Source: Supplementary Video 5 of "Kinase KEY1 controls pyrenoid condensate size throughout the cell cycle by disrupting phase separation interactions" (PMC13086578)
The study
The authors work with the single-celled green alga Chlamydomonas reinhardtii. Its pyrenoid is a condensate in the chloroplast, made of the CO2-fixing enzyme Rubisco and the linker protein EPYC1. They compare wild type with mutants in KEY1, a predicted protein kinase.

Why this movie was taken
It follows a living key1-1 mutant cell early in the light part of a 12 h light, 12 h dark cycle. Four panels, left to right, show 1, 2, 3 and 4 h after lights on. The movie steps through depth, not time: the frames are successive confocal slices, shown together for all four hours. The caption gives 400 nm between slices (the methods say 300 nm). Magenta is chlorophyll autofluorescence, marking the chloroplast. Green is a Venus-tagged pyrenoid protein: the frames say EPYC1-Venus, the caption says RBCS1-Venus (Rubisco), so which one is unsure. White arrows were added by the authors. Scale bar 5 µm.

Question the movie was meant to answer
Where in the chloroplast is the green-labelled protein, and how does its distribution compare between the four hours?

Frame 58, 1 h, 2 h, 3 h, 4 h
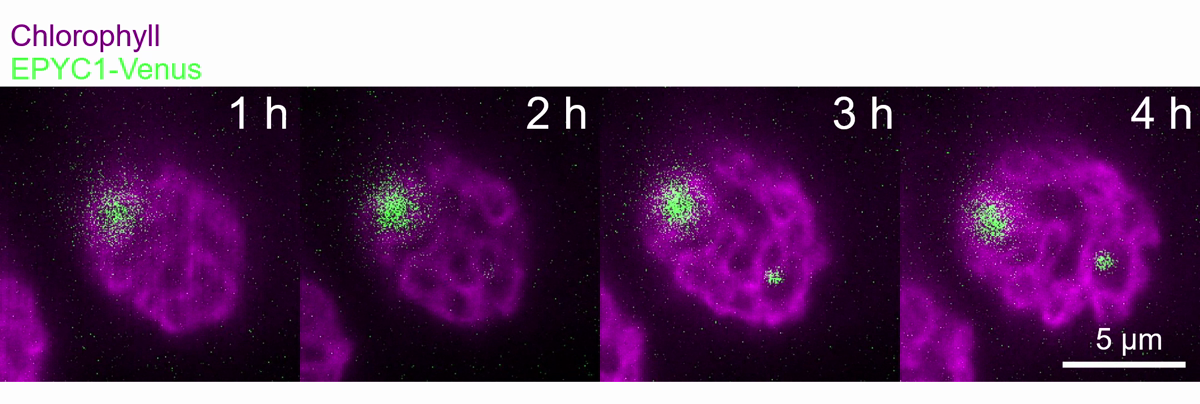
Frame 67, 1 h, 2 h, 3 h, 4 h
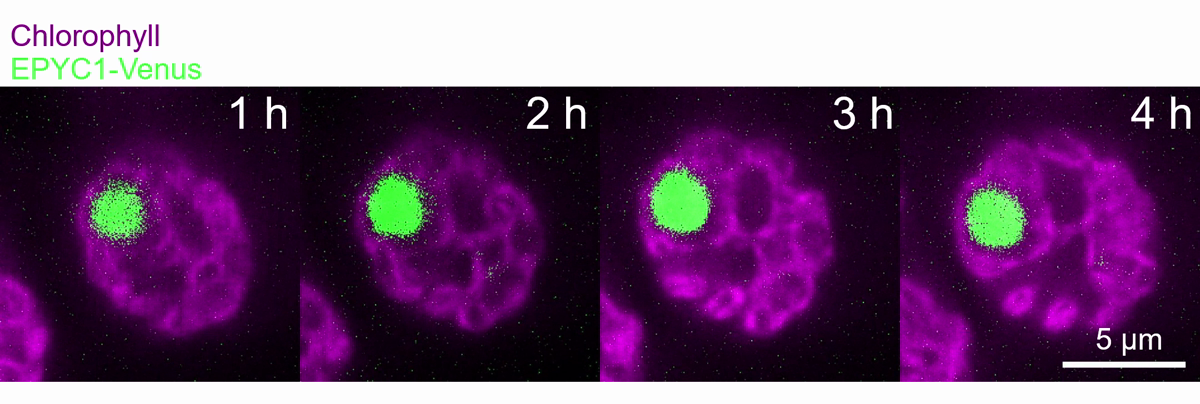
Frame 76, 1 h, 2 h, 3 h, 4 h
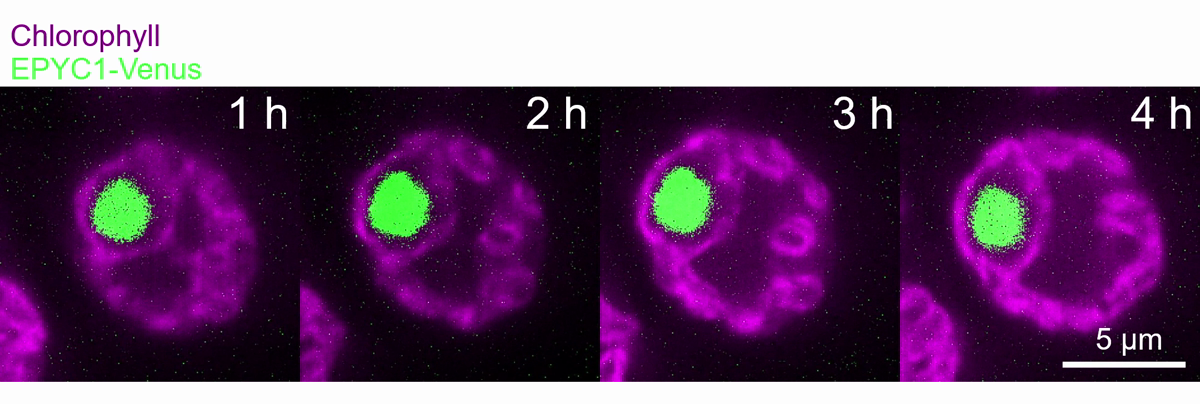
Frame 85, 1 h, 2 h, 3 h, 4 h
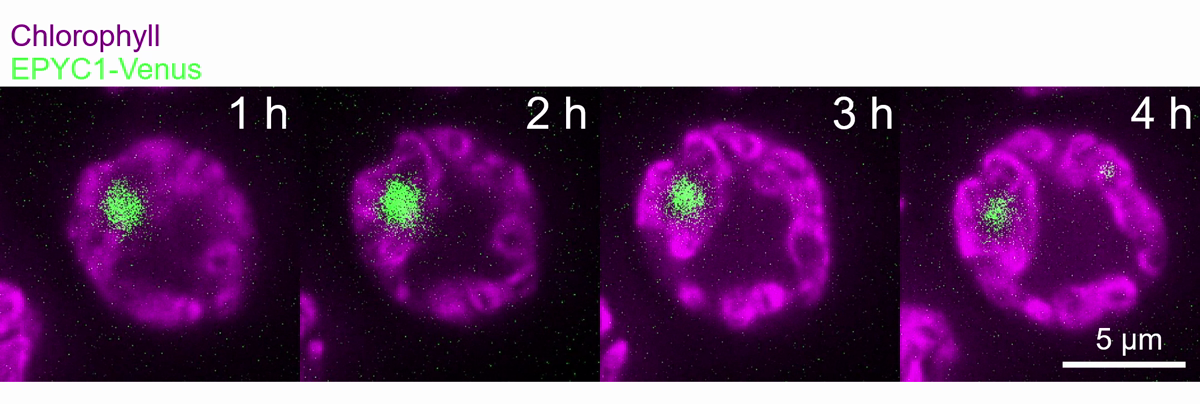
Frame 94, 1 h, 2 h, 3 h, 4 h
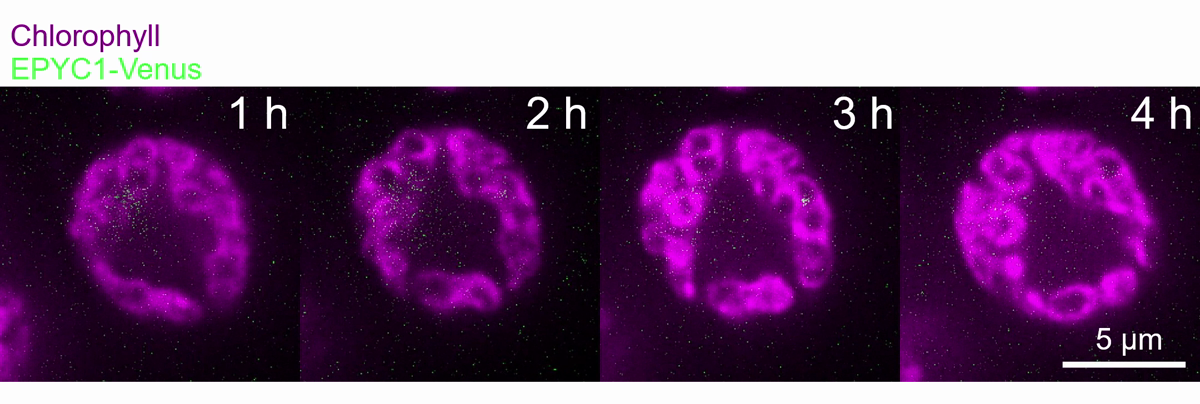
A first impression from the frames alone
All three extra bodies become detectable in the same one-hour window. Seen: none of the three puncta is detected at 1 h, all three are present but weak at 2 h, and no additional site is seen at 3 h or 4 h. Inference: independent random seeding would probably spread their appearances over time. A shared onset followed by no new sites looks more like one chloroplast-wide trigger. The dilute pool could briefly cross saturation after lights on and then be held down by the bodies already formed. A light-driven change in linker binding or synthesis would also fit. The main rival is sensitivity: the 1 h large condensate also looks less bright at matching slices, so puncta dimmer than those at 2 h may have been missed.

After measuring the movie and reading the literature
Extra pyrenoid droplets appear within one morning hour
In one algal cell lacking the kinase KEY1, three of three extra droplets of a pyrenoid protein were undetected 1 hour after lights on and present an hour later; the paper already plots this jump for ten cells, and hourly images cannot show whether one trigger set them off.

The claim of one trigger cannot be tested here: it needs imaging every few minutes, shifted lights on and unclipped Venus.

A Chlamydomonas chloroplast normally holds one pyrenoid; cells lacking the kinase KEY1 carry several. This movie shows one key1-1 cell, slice by slice, at 1 to 4 h after lights on. The first reader noticed that all three extra bodies are missing at 1 h and present at 2 h.

That is correct for this cell, 3 of 3 bodies. Searching all 31 slices gives nothing but the pyrenoid at 1 h and exactly three others at 2, 3 and 4 h. The 1 h panel is slightly dimmer, but bodies at half their 2 h brightness would always have been found, and at 0.4 times in at least 98% of trials. Seeds below roughly 20 to 40% could still have been missed. The pyrenoid enlarged as the bodies appeared, which argues against splitting.

A chloroplast-wide trigger is a further step. Three bodies sharing one of three hourly windows has chance one in nine. The paper supplies replication: Extended Data Fig. 3g plots ten mutant cells, whose mean count goes from about 1.2 to 4.0, 5.0 and 4.8, while ten wild-type cells stay near one. Seeding is therefore concentrated between 1 and 2 h. It does not stop there: the mean rises by about one more at 3 h, 4 of 7 distinguishable trace segments rise, and the cell in panel e gains its third new body at 3 h.

My explanation, inferred, is a burst of supply. Around dawn Rubisco moves into the pyrenoid and pyrenoid genes peak, and the authors say extra bodies persist because ripening is effectively absent as material is added. One measurement goes against simple supply: after 2 h the displayed pyrenoid volume falls (15.2, 14.3, 12.5 µm3) while the bodies grow. Bleaching, clipping or transfer could explain that. Independent seeding at a declining rate, the 18 to 28 °C step of the chamber and mounting in agarose under oil would look the same at hourly sampling. Extrapolating growth back gave no common onset.

One lead: wild-type EPYC1 is minimally phosphorylated until hour 2 and shifts at hour 3, whereas the mutant bodies appear by hour 2. If clocks match, KEY1 must suppress extra bodies before bulk phosphorylation is visible. Culture and imaging conditions differ, so this is untested.

Verdict: observation real, already plotted in the source; trigger undecided; low novelty.

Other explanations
1. Lower sensitivity at 1 h. Against: half-brightness puncta would be found at 3 of 3 sites, and the pyrenoid is only modestly dimmer. For: seeds below about 20-40% of 2 h brightness are not excluded, so true onsets may be earlier and staggered. As sole cause about 10%; as a blur on true onset about 50%.
2. Temperature or mounting. For: the chamber goes from 18 °C dark to 28 °C light; cells are embedded in warm agarose in TP under oil. Against: 10 wild-type cells plotted alongside stay near one condensate, but this only shows that KEY1 loss is needed, not that light is the trigger. About 20%, not exclusive.
3. Independent seeding at a declining rate as growing bodies take up material, no trigger. For: large gain then plateau, with later additions. Against: nothing measured here. About 50%, compatible with the best explanation and not separable from it at hourly sampling.
4. Fragments split from the pyrenoid. Against: bodies lie 4-7 µm from one another at widely separate depths, and the pyrenoid enlarges from 1 to 2 h. For: only the later fall in displayed pyrenoid volume. About 5%.
5. Display scaling. Against: background lit fraction is 1.2-1.5% at all hours. Under 5%.

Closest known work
PMC13086578 (source, opened): same mutant and hours, count per hour plotted for 10 cells; left over is only the question of within-cell synchrony and its trigger, which remains untested. PMC12632510 (preprint, opened by passage): same statement and the Extended Data Fig. 3 legend in part. PMC10473226 (review, opened by passage): wild-type daughter chloroplasts lacking an inherited pyrenoid form several puncta de novo that ripen to one; dawn relocalization of Rubisco and dawn transcript peak; differs in being wild type and, for the puncta, at division. PMC13159163 (not opened, search abstract only): condensate nucleation from supersaturated solution in vitro.

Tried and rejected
Faint 1 h punctum at site A (lit 0.14): rejected as pyrenoid halo, fading to background in slices 26-29. 4 h extra blobs: scale-bar text. Dating onset by extrapolating punctum growth back: signals are clipped and give contradictory onsets (A before 1 h, B and C near 1 h), so not used; the disagreement offers no support for a common onset. Division movies as controls: wrong time of day. Earlier wording "most cells gain at 3 h" withdrawn, because overlapping traces cannot be counted as cells.

